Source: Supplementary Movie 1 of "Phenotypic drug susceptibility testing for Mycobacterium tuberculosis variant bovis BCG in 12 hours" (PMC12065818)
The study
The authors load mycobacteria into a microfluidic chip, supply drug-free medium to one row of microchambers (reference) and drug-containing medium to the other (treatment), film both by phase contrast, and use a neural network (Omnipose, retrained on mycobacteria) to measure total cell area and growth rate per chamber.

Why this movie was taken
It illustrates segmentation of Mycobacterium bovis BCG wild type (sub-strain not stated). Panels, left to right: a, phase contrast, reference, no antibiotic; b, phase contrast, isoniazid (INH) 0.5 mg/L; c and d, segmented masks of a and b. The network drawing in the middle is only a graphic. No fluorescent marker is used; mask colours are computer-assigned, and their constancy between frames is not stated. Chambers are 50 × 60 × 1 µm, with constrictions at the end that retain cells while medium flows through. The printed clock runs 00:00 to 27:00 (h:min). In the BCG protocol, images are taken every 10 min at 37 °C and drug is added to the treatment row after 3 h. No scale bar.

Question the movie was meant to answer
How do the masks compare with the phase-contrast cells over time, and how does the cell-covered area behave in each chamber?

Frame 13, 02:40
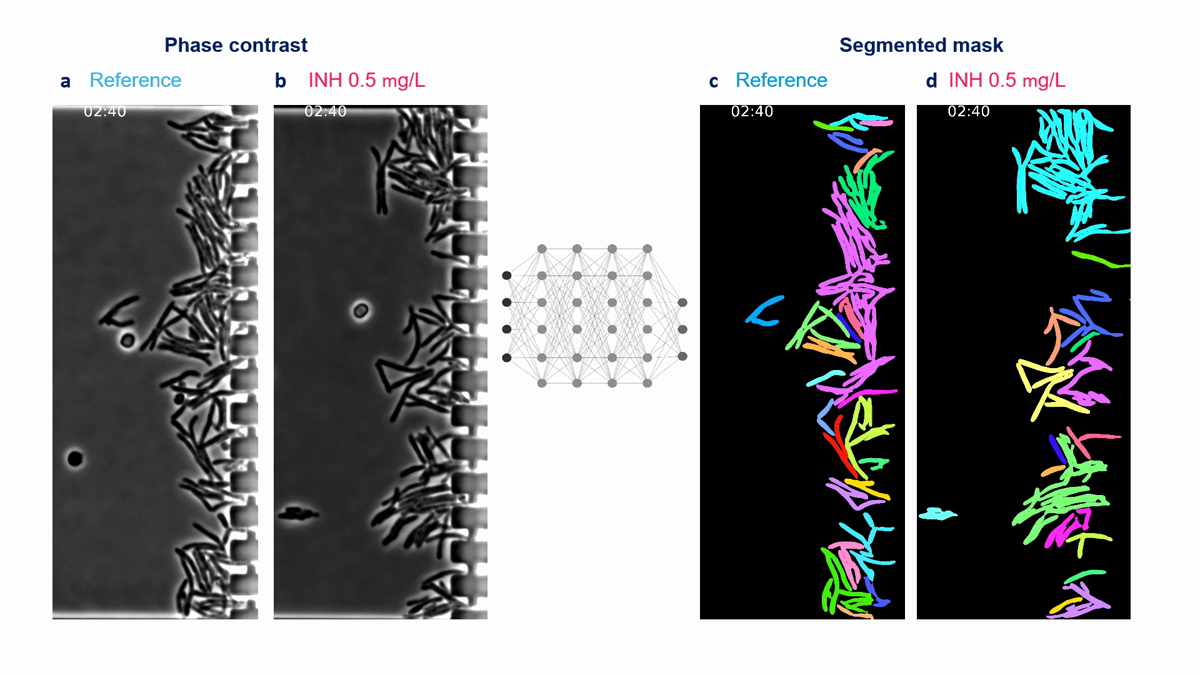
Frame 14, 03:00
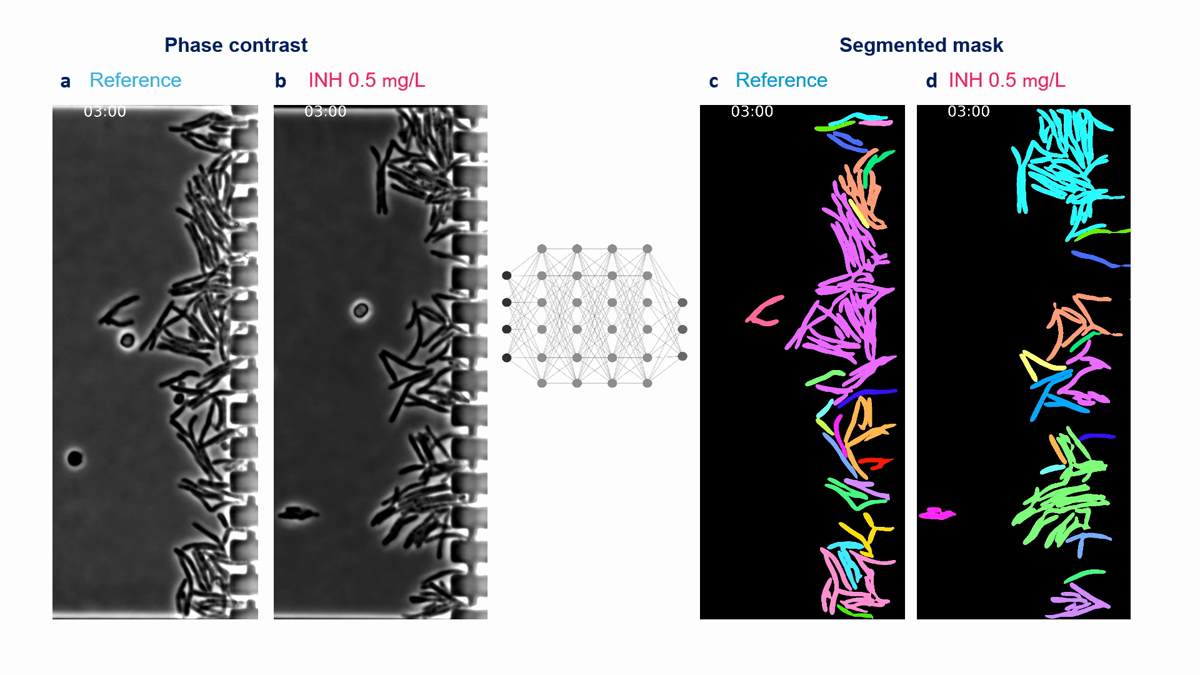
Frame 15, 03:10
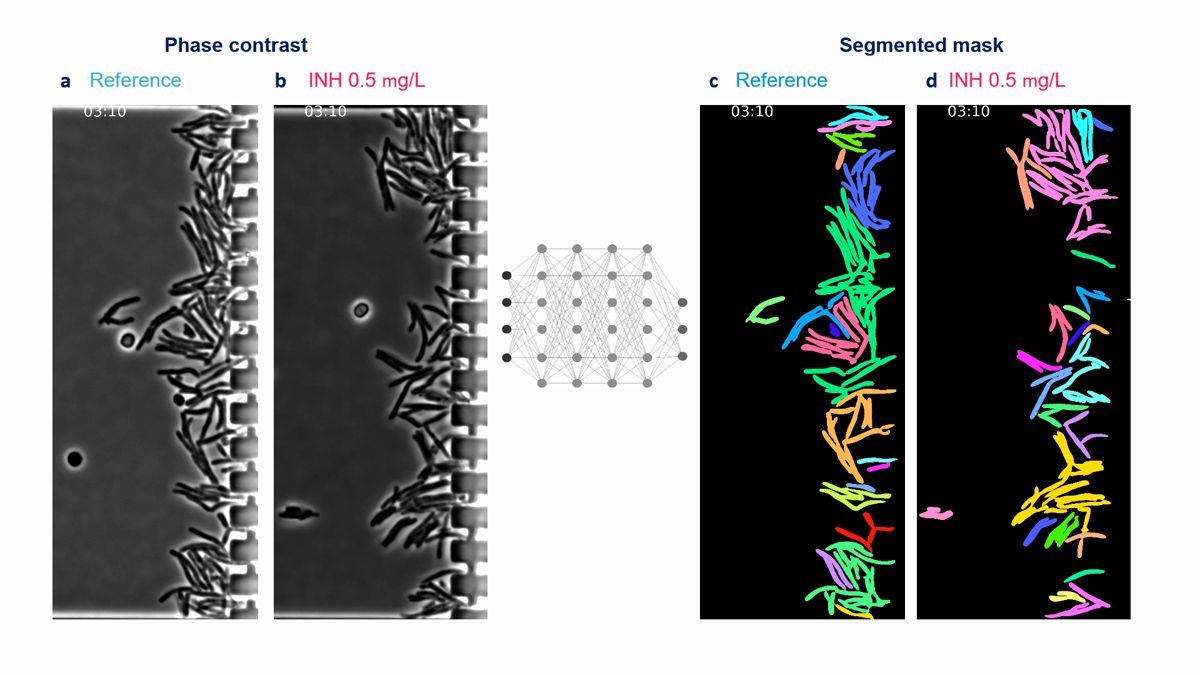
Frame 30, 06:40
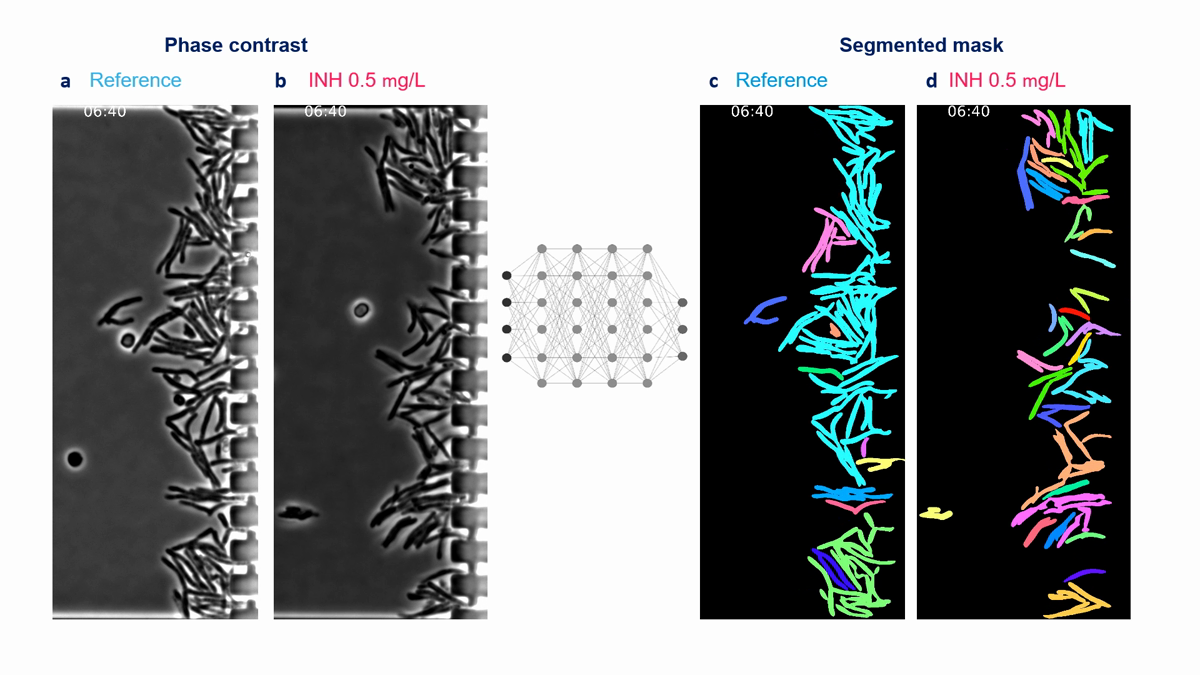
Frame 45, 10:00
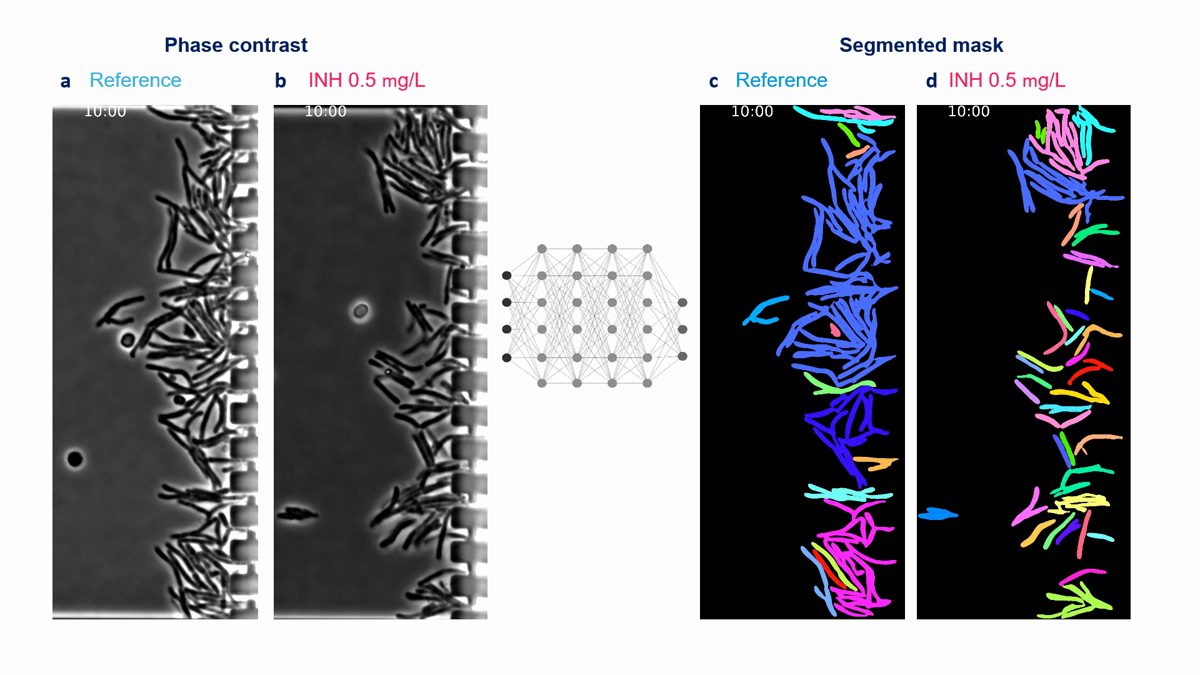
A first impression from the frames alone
New rods join the barrier during treatment, so part of the treated area gain is immigration or relocation, not growth. Seen: at 06:50 this gap holds one rod. By 07:30 its mask is a wider, doubled body. By 08:10 a further rod lies across the gap at a right angle to it, and it stays to 27:00. Doubling within 40 minutes is far too fast for polar growth, and the extra rod is separate from its neighbours when first sampled. Inference: non-motile BCG was carried in by the flow or slid along the barrier from a neighbouring cluster. Short rods also left this gap near the start. If these rods came from outside the chamber, they make up an appreciable share of the roughly 10% treated gain, so true growth after the drug would be even smaller. The notes do not describe these arrivals.

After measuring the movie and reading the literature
Two treated rods probably shifted within their chamber
In one drug-treated chamber, two rod-shaped bacteria that seemed to arrive in an empty spot most likely moved there from the neighbouring cluster, because two rods vanished next door in the same time steps, so they added very little to the measured cell area.

What could not be tested comes first: the images are at least 10 min apart, the upstream channel is not shown, and rods are unlabelled, so identity is inferred. The SI figure pages were not opened. The claim covers 2 rods in 1 chamber.

The first reader saw extra rods appear in a nearly empty stretch of barrier under isoniazid and asked whether they inflate the treated area gain. The rods are real. At 06:50 the gap holds one rod and the neighbouring cluster's upper edge a V of two. At 07:00 the gap has two and the V one; by 07:30 three and none; by 08:10 one of the three lies across the gap, where it stays. Three rods before, three after. Gap mask goes 233, 436, 605 px while the V goes 317, 197, 0. A box over both sites rises about 65 px, 0.4% of the treated area. The first step is not balanced, by about 80 px; a mask hook on the pillar explains part. Drift is at most 0.6 px.

The reader listed sliding from a neighbouring cluster as one option, and that is the best fit. The conclusion is not supported for these rods: a move within the measured chamber adds no area. Whether other rods enter or leave is open. One rod left this gap between frames 3 and 5, untraced.

The size of the gain depends on the baseline. Treated masks average 18,181 px just before 03:10, about 16,000 px at the low and 18,154 px at the end. Fits give +11% for 03:10-27:00 and +3.4% after 10:00; reference +67% and +43%. Between 03:00 and 03:10 the treated area falls 8% in one step; the reference is rearranged too, but without a net fall. I cannot tell lost rods from overlap or focus there. Movie 5's largest rearrangement is at frame 27, about 03:00 by interpolation. A disturbance at the medium switch is a guess.

In Movie 5 one rod leaves a T-shaped pair as a similar rod appears near the chamber floor in the next frame; Movie 4 shows local shifts. That is one candidate hop in two movies, both drug-treated, so no drug effect can be read from it. A referee of the source paper wrote that mycobacteria tend to move within the chamber; the Methods average many chambers and replace outliers.

Verdict: true observation, probably local relocation, low interest.

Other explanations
Immigration from upstream with coincident loss of two V rods through the barrier (about 8%). For: upstream channel unseen; transit faster than the sampling; first-step imbalance; rods do seem to leave elsewhere (a rod of the same gap goes between frames 3 and 5; Movie 5 has fewer rods in its lower group after frame 27), and I did not trace where they went. Against: two coincidences of timing are needed, and the area is close to balanced.
Division or growth of the resident rod (about 1%): full-length rods lie beside it afterwards; 233 to 605 px in 40 min.
Already there but unsegmented or defocused (under 1%): phase image empty before. A focus lapse does occur at frame 45, after the event.
Drift or splice (under 1%): shift at most 0.6 px, clock in order.

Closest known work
Nearest: PMC12065818 (opened), the source: its peer review file states that mycobacteria move within the chamber. Same chip and organism; what is left is only one local rod and area count. PMC8433163 (opened, passages): M. smegmatis culture device; cells escaping an earlier shallow channel and need for immobilisation; differs in organism and device, no barrier hops in the passages read. PMC5589797, PMC6266593 (not opened): isoniazid on M. smegmatis in microfluidics; search entries only.

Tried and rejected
Clock crop missed the clock, redone in a check. Whole-panel mask change as a relocation detector: flags 03:00-03:10 in both panels, but its 09:50-10:20 treated peak is a focus lapse, and growth mixes with movement in the reference, so it was not used to count hops. Correlation of change between panels was 0.36, includes the switch step and is not evidence of a common driver at 07:00. Literature searches on displacement and on post-fission snapping gave no relevant barrier-hop paper. Chamber-wide census not possible: masks merge and rods overlap.

